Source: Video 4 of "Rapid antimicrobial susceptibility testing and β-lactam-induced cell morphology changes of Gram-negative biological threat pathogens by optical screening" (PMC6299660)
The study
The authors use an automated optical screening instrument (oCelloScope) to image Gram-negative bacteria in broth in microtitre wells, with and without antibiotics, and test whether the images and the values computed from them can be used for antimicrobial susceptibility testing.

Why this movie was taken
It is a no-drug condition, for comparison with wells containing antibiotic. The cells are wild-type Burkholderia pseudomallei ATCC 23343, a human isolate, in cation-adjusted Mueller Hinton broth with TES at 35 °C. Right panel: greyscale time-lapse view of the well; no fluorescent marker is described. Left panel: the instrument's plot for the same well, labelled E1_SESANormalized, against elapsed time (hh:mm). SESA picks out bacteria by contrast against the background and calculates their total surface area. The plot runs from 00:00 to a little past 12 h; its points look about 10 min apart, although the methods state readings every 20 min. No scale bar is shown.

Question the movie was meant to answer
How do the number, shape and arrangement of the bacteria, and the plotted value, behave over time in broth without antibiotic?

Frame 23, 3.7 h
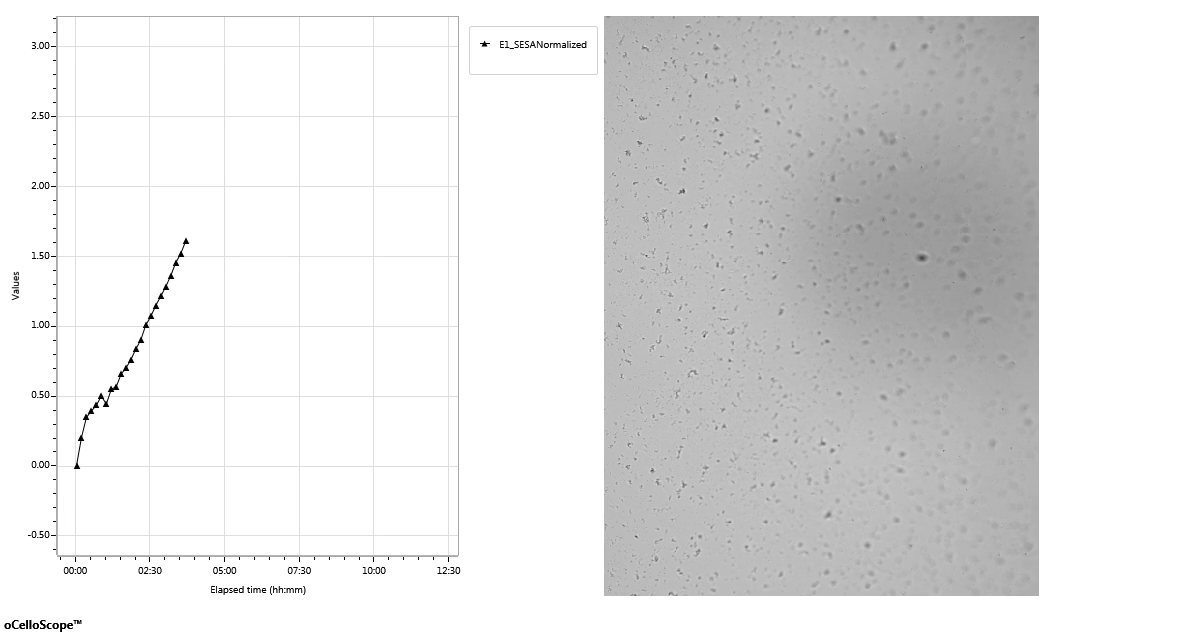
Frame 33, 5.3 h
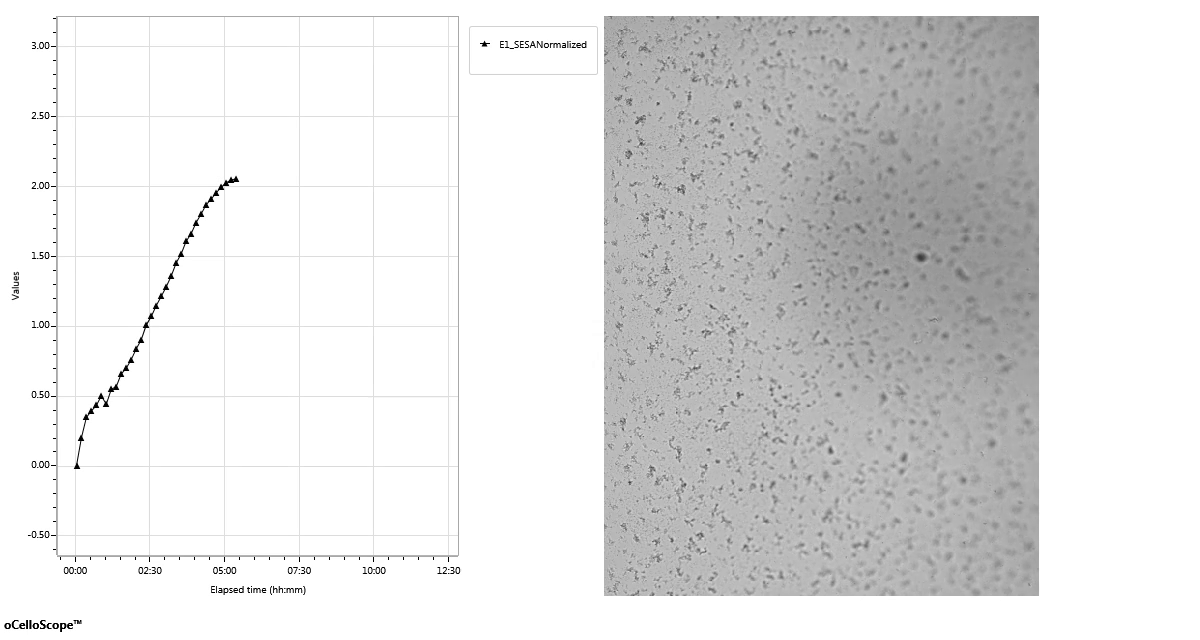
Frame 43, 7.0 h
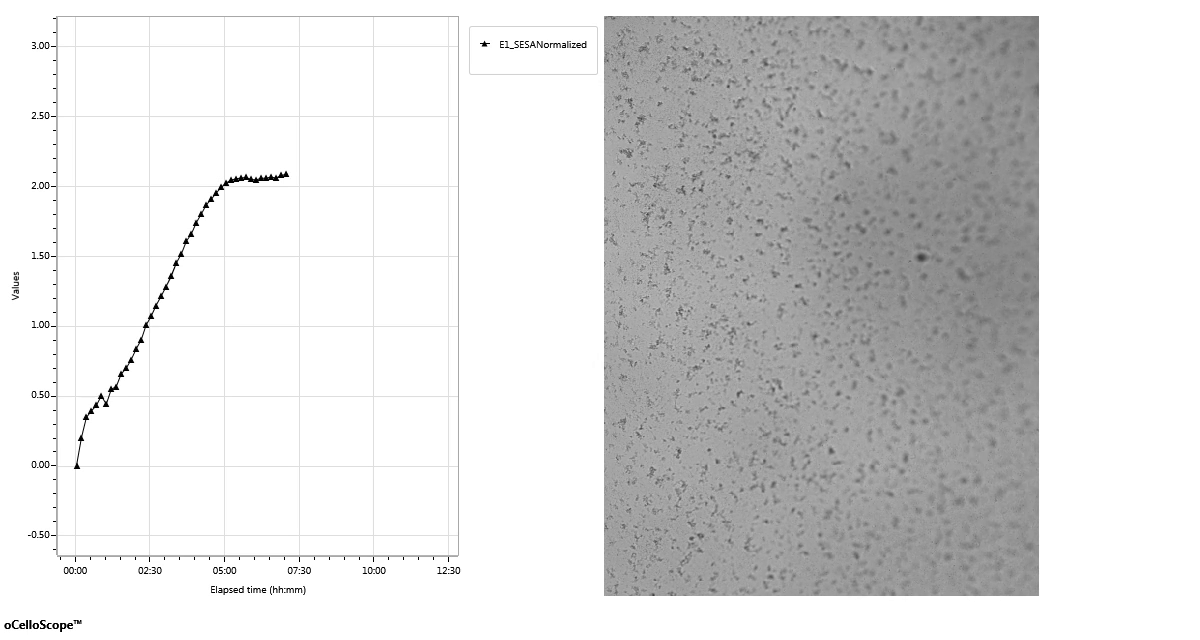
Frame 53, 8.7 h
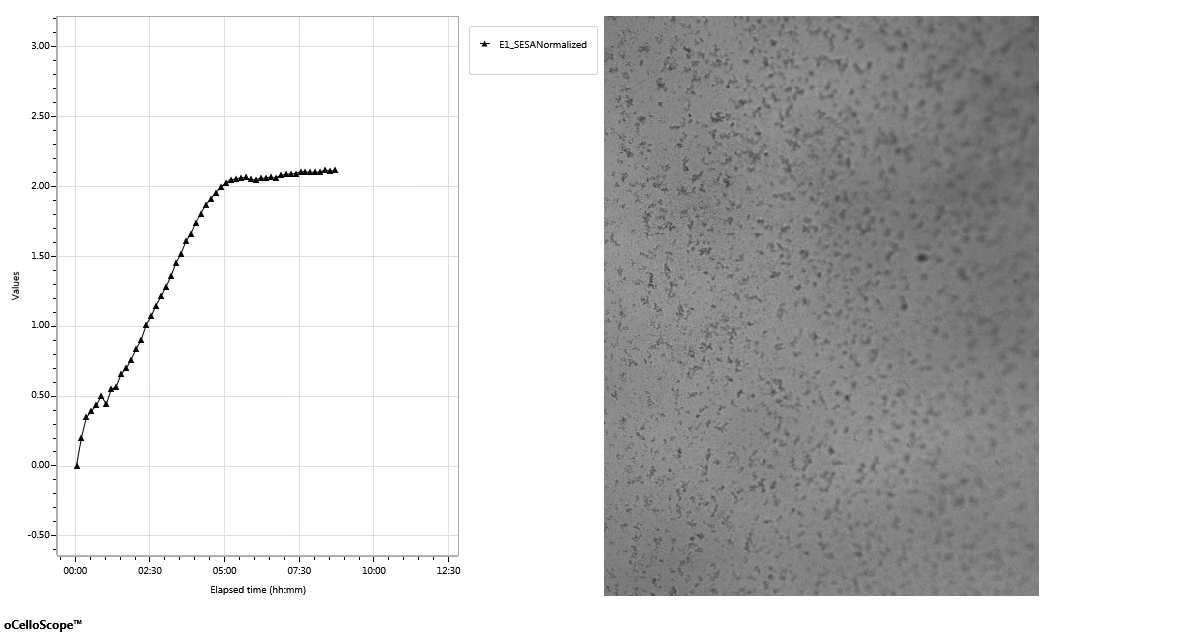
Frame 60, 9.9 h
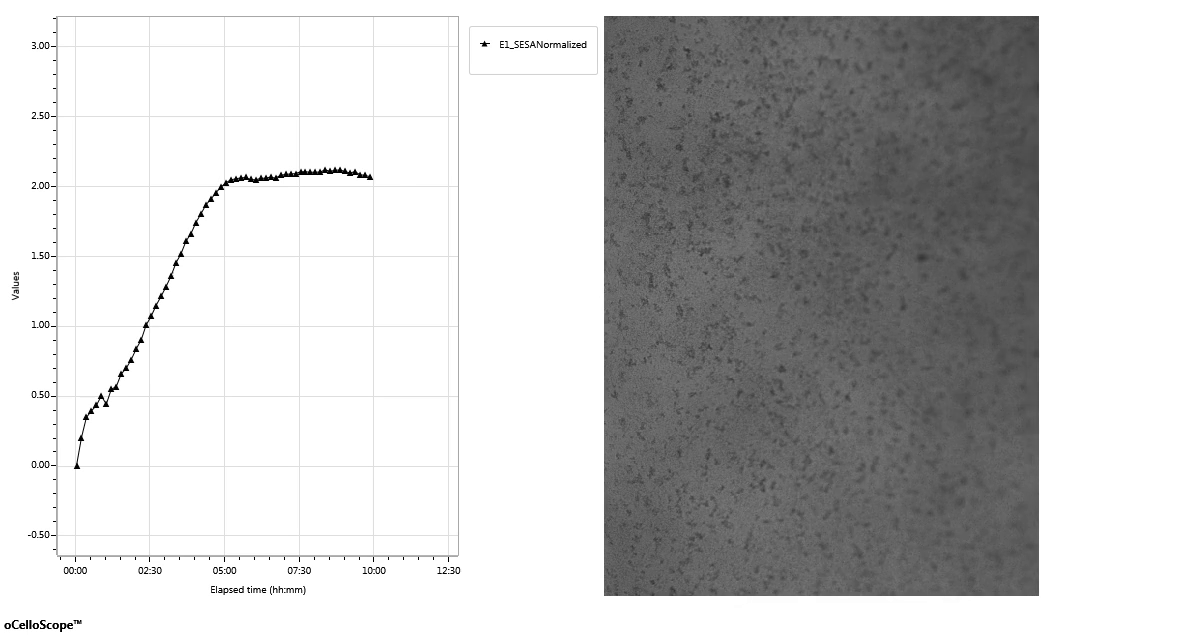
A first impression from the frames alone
Microcolonies almost stop expanding sideways at about 5.3 h and never merge into a lawn. Seen: from 2 to about 4.5 h settled groups enlarge in place and SESA climbs almost straight. After about 5.3 h the clusters keep their positions and rough outlines, gaps remain between them, and from 7.0 to 8.7 h they gain only about a quarter in contrast. Inference: if SESA is log10, detected area had been doubling about every 40 min, so the 3.4 h from 5.3 to 8.7 h would allow about five more doublings. The visible change is far smaller, even allowing for stacking. Either floor cells slowed sharply, or most new cells left for the broth. The field darkens over the same hours, so the well may split into a slow floor population and a growing suspended or surface one. Oxygen depletion at the floor is a plausible cause (the species respires mainly with oxygen) but is not measured.

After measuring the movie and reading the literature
Bacterial clumps stall while the well keeps darkening
In one drug-free well, clumps of a Burkholderia pseudomallei strain on the floor nearly stop gaining material at about 5.3 hours while the well goes on darkening almost as fast for another hour, which suggests, without proving it, that most new cells end up in the liquid.

No departing cell was tracked, suspended cells were not counted, and there is no second drug-free movie of this strain. What follows describes one well.

Burkholderia pseudomallei ATCC 23343 settles and grows as clumps on the floor. The first reader said these nearly stop spreading at about 5.3 h. That holds. Of 213 clumps, 166 grew more than 1.5-fold in the hour before the break and 2 in the hour after. Floor cover, rising from 4% at 3.7 h to 20% at 5.3 h, then stays near 19-20% for an hour. Two details differ: there is a shallow dip, and after 7 h clumps grow slowly again, area rising 37% by 8.7 h with some joining.

The reader asked whether floor cells slow or new cells leave for the broth. I divided the field into 48 tiles. Clump growth fell to less than half in 47, while total darkening kept at least three quarters of its rate in 45. It was equal or faster in only 19, so a slight slowing is present. The median doubling time was 41 min before and 43 min after, and about 100 min from 6.3 h. Haze in the gaps appears within the same half hour. A well-wide shortage at 5.3 h therefore fits poorly; a shortage inside clumps is untested. That the haze consists of cells from the clumps is inference.

Masking is an unlikely main cause: debris contrast and image sharpness stayed steady through the break, and Y. pestis reaches 77% cover under the same measurement. Three results weaken the reading. Flicker in the gaps, a possible sign of moving cells, rises gradually rather than switching on. SESA also flattens near 5 h in the ceftazidime and amoxicillin-clavulanate wells, which do not darken. And contrast-independent overlap shows no large detachment.

None of five other movies repeats the pattern, but they differ in strain, species or drug. The paper plots the plateau as a triplicate mean and shows separate clumps at 8 h; the text read says only that strains aggregate differently.

The nearest known cases are P. aeruginosa dispersing on starvation with rising OD and its daughters detaching after division in flow cells. What is left is timing: here clumps stall about an hour before overall darkening slows. It is a modest case, and a reminder that a flat SESA curve need not mean growth has stopped. Tracking departing cells and counting suspended ones would settle it.

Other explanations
(1) Floor cells slow while an independent suspended population grows: about 20%. For: clumps persist and a pre-existing suspended population becomes visible only once dense. Against: the suspended part would have to make up the lost floor growth closely, in 45 of 48 tiles.
(2) Well-wide oxygen or nutrient shortage at 5.3 h: about 8%. Against: darkening hardly slows until about 6.3 h. Local shortage inside clumps is untested and would be a form of rival 1. The wells had a breathable film.
(3) Optical masking: about 8%. Seen in favour: a one-step pattern change at f33-34 (overlap 0.65 against about 0.8). Against: sharpness ratio was steady, 1.071 at f33, 1.063 at f34, 1.101 at f35; debris contrast 0.605, 0.631, 0.586 at f33, f36, f39. The 10-14% dip could still be partly optical; the loss of several-fold growth is not.
(4) Upward growth: about 4%. It should still add absorbance; height was not measured.
(5) SESA ceiling: rejected as a general limit (Y. pestis), though SESA is normalised to each well.

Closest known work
NEAREST: PMC2677461 (passages opened): P. aeruginosa aggregates and surface biofilms disperse as OD rises. Same: material moves from attached to suspended while OD rises. Differs: triggered by starvation, near-complete loss.
PMC6029103 (passages opened): in P. aeruginosa flow cells one daughter often stays attached and the other detaches, during early biofilm formation. Same idea as export of new cells, directly tracked there; differs in species and flow, and has no whole-culture switch in the passages seen.
PMC7364477 (passages opened): B. pseudomallei 724644 amasses in groups during the first 10 h without drug; Bp1651 does not aggregate. Same strain-dependent clumping; no stall reported in those passages.
PMC6299660 (source, opened): plots the plateau and shows clumps.
LEFT AS NEW: only the timing in this one strain and well, with clumps stalling about an hour before overall darkening slows. PMC9899790 was seen as a listing only.

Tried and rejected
Calibrating SESA against my area: correlation 0.99 but slope 0.57, not usable. Mass detachment: footprint retention over six frames fell from 0.93 to 0.7, but a contrast-independent version fell only 0.62 to 0.56, so not claimed. Gap flicker as a sign of newly swimming cells: rises gradually from early on, no switch, so not claimed. Focus step at f33-34: not supported by the sharpness ratio. Drift: below 1 px in the shifts printed. A first run on the other movies returned nothing; repeated in checks.

